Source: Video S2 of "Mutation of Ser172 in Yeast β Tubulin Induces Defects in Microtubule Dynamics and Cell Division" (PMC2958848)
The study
The authors replace Ser172 of Tub2p, the only β tubulin of the budding yeast Saccharomyces cerevisiae, with alanine (S172A, "SA", neutral) or glutamate (S172E, "SE", meant to mimic phosphorylation), and test what this does to microtubules and cell division.

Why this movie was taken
To see cytoplasmic microtubules in living pre-anaphase cells and count how many appear in a fixed period. Cells carry a plasmid expressing Bik1p-GFP, a microtubule plus-end tracking protein fused to GFP, which here labels both the spindle inside the nucleus and the cytoplasmic microtubules (bright on dark, greyscale). Three panels: wild type (WT, left), SA (middle), SE (right). Living cells at 30°C, five focal planes 0.5 µm apart at each time point, one time point every 10 s for 15 min; the printed clock runs from 0 to 900 sec. Scale bar 3 µm.

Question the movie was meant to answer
How many cytoplasmic microtubules appear over 15 min in each strain, and how do they behave?

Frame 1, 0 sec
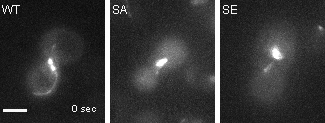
Each budding yeast cell builds its microtubules from spindle pole bodies embedded in the nuclear envelope. The inner face nucleates the spindle, while the outer face nucleates a few cytoplasmic microtubules whose dynamic plus ends probe the cortex. In other work, these microtubules position the spindle at the bud neck through Kar9-myosin transport and dynein pulling. Ser172 lies near β-tubulin's exchangeable GTP site, so changing it could alter assembly or turnover. The movie tests this by following how often microtubules appear, and how long they grow and last.

All three cells are large-budded and pre-anaphase, with Bik1p-GFP concentrated in a short, undivided spindle. The wild-type spindle is bilobed at the neck, probably reflecting plus ends and kinetochores clustered into two groups. One long cytoplasmic microtubule bends along the bud cortex, and a fainter, shorter one enters the mother. The SA spindle lies near the neck with only a faint stub toward the bud. The SE spindle is compact and sits in one cell body, and a short microtubule points toward the neck, brighter at its far end, as expected for Bik1p at a plus end.

One frame cannot establish strain differences, and plasmid expression makes brightness a poor measure of microtubule amount.

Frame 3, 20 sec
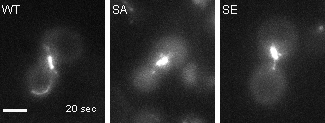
The cytoplasmic microtubules are reorienting and changing length within seconds, while all three spindles stay short and undivided. In wild type, the bud microtubule lengthens by roughly half a micrometre in the first 10 s, then holds against the curved cortex. A short, bright projection of about half a micrometre now diverges from the same bud-side pole beside the long one, possibly a second microtubule. The fainter mother microtubule swings to a new angle, so its attachment at the spindle pole body is probably flexible, and the spindle drifts about 0.4 µm toward the mother. Its two lobes merge into a bar, perhaps through kinetochore movement or a slight tilt, so the bilobed pattern is not a fixed feature.

The SE microtubule pivots to point straight through the neck and looks about half as long. Depolymerisation probably contributes, but tilting could also shorten its projection. A small spot also appears beside the SE spindle, possibly a new cytoplasmic microtubule, though it needs to persist to count. The SA bud-directed microtubule stays short, with a Bik1p spot near the neck. A slight protrusion from the SA spindle coincides with a focus change, so it remains uncertain.

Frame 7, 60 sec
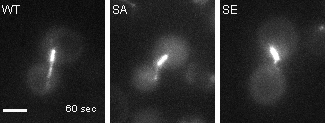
The wild-type bud microtubule has switched from holding against the cortex to net shortening. Its tip retreats around the bud as the arc straightens, going from roughly 5 µm to just over 4 µm in 20 s, within the spread measured for yeast shrinkage in other work (2.0 ± 1.4 µm/min, PMC6754230). At 50-60 s only a faint, blurred continuation of it remains, a drop too fast for depolymerisation alone, so it has probably left focus. The bright part near the pole looks like a second, shorter microtubule: it continues the projection seen earlier, reaching about 1 µm at 40 s and 2 µm at 60 s, a plausible growth rate. Meanwhile the spindle moves about 0.8 µm toward the mother, mostly by 40 s, and lines up with the straightened microtubule. Elastic recoil of the bent microtubule or a pull from the mother side could explain this.

The SE neck-directed microtubule dwindles to a stub by 60 s, which favours depolymerisation over tilting. The spot beside its spindle did not persist, so it does not support a new microtubule.

The SA microtubule persists, extends slightly and swings along one side of the bud. Its spindle now appears as a clean bar, but the cell's orientation or focus changed too. No spindle has entered anaphase.

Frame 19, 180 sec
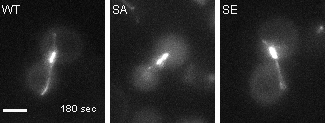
The SE microtubule resumes net growth toward the other cell body, showing that this strain's microtubules can still lengthen quickly. From a stub at 60 s, it reaches about 1 µm at 80-100 s, 2 µm by 140 s and over 3.5 µm by 180 s, with Bik1p brightest near its far end. Rescue of the stub or fresh nucleation at the same pole would look alike. The steepest gain, at 140-160 s, coincides with a swing, so tilting into view probably contributes. A second SE microtubule projects from the opposite spindle end at 90-100 s, disappears, then returns at 160-180 s; turnover or leaving focus could explain this.

The wild-type cell has at least two microtubules in the bud: usually they lie together as one line of about 3 µm, but at 110 and 130 s its end splays into two tips. The line then lengthens beyond 4 µm and bends again, probably against the cortex. A mother-side microtubule also reappears.

SA's bud-directed microtubule holds at roughly 1.5 µm to about 100 s and nearly vanishes by 140 s, then a faint, spotted one appears at a new angle. Spindles remain short and pre-anaphase.

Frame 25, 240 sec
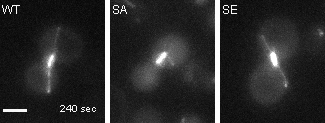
Wild-type and SE cytoplasmic microtubules are now working on both sides of the spindle, and both spindles shift toward the other cell body. In SE, the spindle moves about 0.8 µm, mostly between 190 and 210 s, while its neck-directed microtubule bends along the cortex. Initially the opposite microtubule's tip stays near the cortex as it elongates behind the moving spindle, so it may be pushing; dynein pulling along the bent microtubule would also fit. The neck-directed microtubule then switches to shortening, reaching about 2.8 µm, while the opposite one doubles to roughly 2.4 µm, its persistence arguing for a genuine second microtubule.

In wild type, the bud microtubule straightens and shortens by about 1 µm as the mother one grows by a similar amount. The spindle drifts roughly 0.5 µm budward, consistent with cortical pulling coupled to shortening, or pushing from the mother.

SA's spotted microtubule fades by about 210 s. A short projection into the mother at 240 s could be new, but must persist to count.

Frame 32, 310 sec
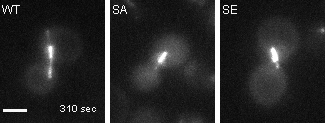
Depolymerisation now dominates in SE: both cytoplasmic microtubules shrink steadily. The longer opposite one is gone by 300 s, a loss of about 2.5 µm in a minute, and the neck-directed one falls from about 2.6 µm to a stub. Progressive shortening argues against simple loss of focus. The SE spindle slips about 0.5 µm away from the neck only after 290 s, perhaps because it has lost cortical contacts that held it.

In wild type, the spindle moves about 1 µm toward the mother as that microtubule shortens by over 1 µm, its tip staying near the cortex but sweeping sideways. Capture-shrinkage or dynein pulling would fit. The bud microtubule also shortens by nearly 1 µm; a second Bik1p spot along it could mark a shorter, bundled microtubule.

SA's mother-side projection reappears longer at 260 s, reaching toward the mother cortex, and stays visible to 290 s before vanishing by 310 s, so it was probably a real but short-lived microtubule. A faint bud-directed stub persists from 280 s. No spindle has elongated.

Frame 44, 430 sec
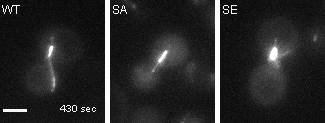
The SE cell moves from depolymerisation to renewed assembly. Its neck-directed stub is lost by about 330 s, but a side microtubule appears at 370 s and persists, lengthening to 1-1.5 µm. Short ones also point toward the neck at 390-410 s and away from it at 430 s. Fresh nucleation at the spindle poles is likely. The thin, roughly 3 µm microtubule seen at 370 s came and went too quickly for polymerisation alone, so it probably swung through focus. The SE spindle looks rounder, probably from tilting.

In wild type, the bud microtubule is rescued and grows fairly steadily from about 2.4 µm at 330 s to over 4 µm, as the mother one shrinks to about 1 µm. At 410 s the spindle jumps about 0.7 µm motherward, tilting as the microtubule pivots at its pole, and returns by 430 s as the microtubule bends along the bud cortex. A transient pull or push is possible.

SA's bud-directed stub elongates to nearly 2 µm and persists, showing that this strain can sustain growth. No spindle has entered anaphase.

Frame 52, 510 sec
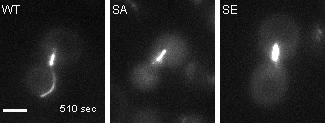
The wild-type cell now draws its spindle toward the bud along its cytoplasmic microtubule. Between 430 and 460 s the spindle moves about 0.9 µm back to the neck, while the microtubule tip travels about 1.5 µm around the bud cortex by 470 s. The microtubule gains at most half a micrometre, so it is largely sliding along the cortex, not just growing. In other work, such sliding is the usual mark of cortical dynein pulling (PMC6080947), though dynein is not labelled here and a push from the mother is not excluded. Both movements then stall, with the microtubule still curved to nearly 5 µm.

In SE, the side microtubule shrinks and is lost by about 470 s, while the neck-directed one grows from about 1.5 to 2.3 µm with a Bik1p-rich tip. Its near-disappearance between 500 and 510 s is too fast for depolymerisation alone and coincides with the spindle appearing longer, so tilting is likelier than anaphase.

SA's bud-directed microtubule persists to 470 s, then shortens to a swinging stub; a faint mother-side one is visible at 450-470 s, in line with the spindle.

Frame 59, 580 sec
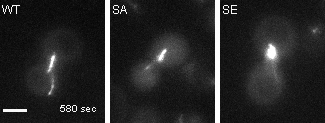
The wild-type bud microtubule shortens and straightens while the spindle stays almost in place. It falls from nearly 5 to about 3.4 µm: between about 520 and 560 s the tip retreats along the cortex as the arc straightens, as expected of depolymerisation, and then the tip nearly holds still. The bright spindle body moves no more than 0.2-0.3 µm budward by 580 s, so any capture-shrinkage or dynein pull has moved it little. The spindle nevertheless looks longer, from about 1.5 to 2.3 µm, because a thinner, dimmer segment extends from its bud-side end at 570-580 s, just beside the base of the long microtubule. A short second cytoplasmic microtubule lying nearly in line with the spindle is likelier than early anaphase, since the spindle body keeps its length and its mother-side end does not move away.

SA's bud-directed microtubule grows again: its Bik1p-rich end moves gradually from about 1.3 to nearly 2 µm ahead of the spindle between 540 and 580 s.

SE's neck-directed microtubule reappears at about 3 µm within 10 s, too fast for polymerisation, and persists. With the spindle compact again, this supports tilting or defocus rather than anaphase at 510 s.

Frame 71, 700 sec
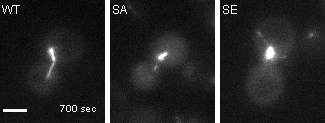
The wild-type cell creeps its spindle further toward the bud, then abruptly loses its hold. From 580 to 650 s the spindle body advances about 0.4 µm while the bud microtubule shortens from about 3.3 to 2.6 µm behind a nearly fixed tip, as end-on pulling coupled to shrinkage would produce. Between 650 and 700 s the spindle slips back about 1.4 µm, half of it in one 10 s step at 660-670 s, and the tip retreats with it at nearly constant length, near 2.5 µm. This suggests lost cortical contact or a pull from the mother rather than depolymerisation alone. The thin extension of the bud-side pole meanwhile swings out of line and splays as a short second projection at 620-670 s, leaving a spindle of about 1.6 µm, so it was a microtubule and not anaphase. The angled microtubule at 700 s may be the original after pivoting or this second one grown.

SE's microtubules change length in opposite directions: its neck-directed one holds near 3 µm to about 620 s, then shrinks and is lost by about 690 s, while a new one appears by 590 s, grows to about 3 µm by 680 s while sweeping away from the neck, then shortens. A faint third projects at 680-700 s.

SA's microtubule shortens to just under 1 µm by 660-670 s, then pivots and regains a little length.

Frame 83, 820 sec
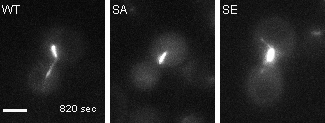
The SE cell keeps replacing its cytoplasmic microtubules. The one angled away from the neck finishes shrinking and is gone by 740 s. The faint side projection proves genuine: it lengthens to about 2 µm with a Bik1p-rich tip, looks broader or splayed at 760 s, then dwindles by 820 s. Others emerge toward the neck from about 780 s and away from it from about 790 s, each reaching roughly 1.5 µm, so new nucleation or rescue is likely.

In wild type, a Bik1p spot stays about 2 µm along the bud microtubule while a faint extension reaches 3.5 µm at 760 s, is not seen at 780-800 s, and is back at nearly 4 µm by 810 s. A return within 10 s is too fast for polymerisation, so the long microtubule probably persisted out of focus, with the spot marking the end of a shorter one bundled with it. The spindle swings about 30° as its bud-side pole retreats motherward, and the swing then largely reverses, probably reflecting shifting cytoplasmic forces.

SA's microtubule lengthens briefly to about 1.6 µm at 710 s, then shrinks and is not seen from 760 s, leaving no detectable cytoplasmic microtubule. All spindles remain short.

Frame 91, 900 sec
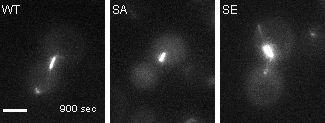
The wild-type cell draws its spindle back toward the bud. By 850 s the spindle swings into line with the mother-bud axis, and over 830-900 s it advances about 1.5 µm, of which at most 0.3 µm could be movement of the whole cell. A Bik1p spot appears at the far bud cortex at 850 s, brightens and becomes hooked by 890 s. A faint microtubule links it to the bud-side pole. The gap shrinks from over 4 to about 3.3 µm as the spot stays nearly still, fitting capture-shrinkage or dynein pulling. The spot appeared too fast for growth alone, so an existing microtubule probably came into focus or concentrated Bik1p at its tip. From 860 s a faint microtubule, about 1 µm long and clearest at 880 s, also projects from the opposite pole into the mother, trailing the advancing spindle.

Both SE microtubules grow to roughly 3 µm by 870 s; the neck-directed one then shortens to about 2 µm as the spindle shifts about 0.4 µm motherward. SA gains no lasting microtubule, and its spindle hardly moves.

All cells end pre-anaphase. SE made the most microtubules. SA's were the shortest and usually single, but its number is not clearly below wild type's, and one cell per strain cannot establish the mutations' effects.

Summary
Cytoplasmic microtubules grow from the spindle poles, probe the cortex and shrink, helping to place the pre-anaphase spindle. The wild-type cell kept a long, repeatedly rescued bud microtubule, often with a shorter one beside it (10-130, 570-670 s), and intermittent mother-side ones (0-60, 120-440, 860-900 s). Its spindle shuttled over about 2.5 µm: motherward at 0-40 and 240-310 s, toward the bud at 430-460 s as the microtubule slid along the cortex, and slightly further at 580-650 s as it shortened. It slipped back about 1.4 µm at 650-700 s, then advanced at 830-900 s. Dynein pulling and capture-shrinkage would fit, but neither was labelled.

The SE cell cycled through loss and replacement: growth to over 3.5 µm by 180 s, near-complete loss by 310-330 s, then new microtubules around 370-430, 590, 680 and 780-800 s, often several at once.

The SA cell mostly had one short, bud-directed microtubule, about 1.5 µm early and nearly 2 µm around 410 and 580 s, with brief mother-side ones at 240-290 and 450-470 s and none lasting after 760 s. Its spindle moved less than 1 µm in all. No spindle clearly entered anaphase.

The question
The movie answers partly. My approximate counts, including those present at the start, are eight to ten in SE, four or five in SA and five or six in wild type. Reappearances after defocus and bundling make these uncertain. SE clearly made the most, through repeated turnover on both sides of the spindle (180, 430, 900 s). Wild type and SA cannot be separated by number. They differ in behaviour: wild-type microtubules were long and persistent (0, 430, 580 s), whereas SA's were short, usually single, and absent at 900 s. One cell per strain cannot establish mutation effects.

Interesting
1. SA's spindle stays near the neck from 760 to 900 s, moving under 0.2 µm, without a detectable cytoplasmic microtubule. It may simply lack displacing forces, or have microtubules too faint in Bik1p to see. In the study's companion film of GFP-tubulin, the SA spindle also ranges less over an hour, about 1.5 µm against 5 µm in wild type. The stillness and the absence of detectable microtubules are fairly sure, the cause is not. Image GFP-tubulin together with Bik1p, and sever wild-type cytoplasmic microtubules with a laser, sparing the spindle, to ask whether it stays put.

2. SE microtubules change length in opposite directions at once: at 620-680 s one grows as another shrinks. Local regulation could act on each, or they could compete for tubulin or Bik1p. The opposition is fairly sure, its cause a guess. Track many pairs in cells with labelled poles, varying Bik1p dose.

3. A Bik1p spot stays about 2 µm along the wild-type bud microtubule at 700-830 s while a faint extension beyond it comes and goes, returning within 10 s at 810 s. A shorter microtubule bundled with a longer one that drifts out of focus would fit, and the bud microtubule does splay into two at 110, 130 and 620-670 s. A lattice-bound Bik1p patch is the alternative. Confidence is moderate. Two-colour tubulin and Bik1p imaging, or electron tomography, would distinguish them.

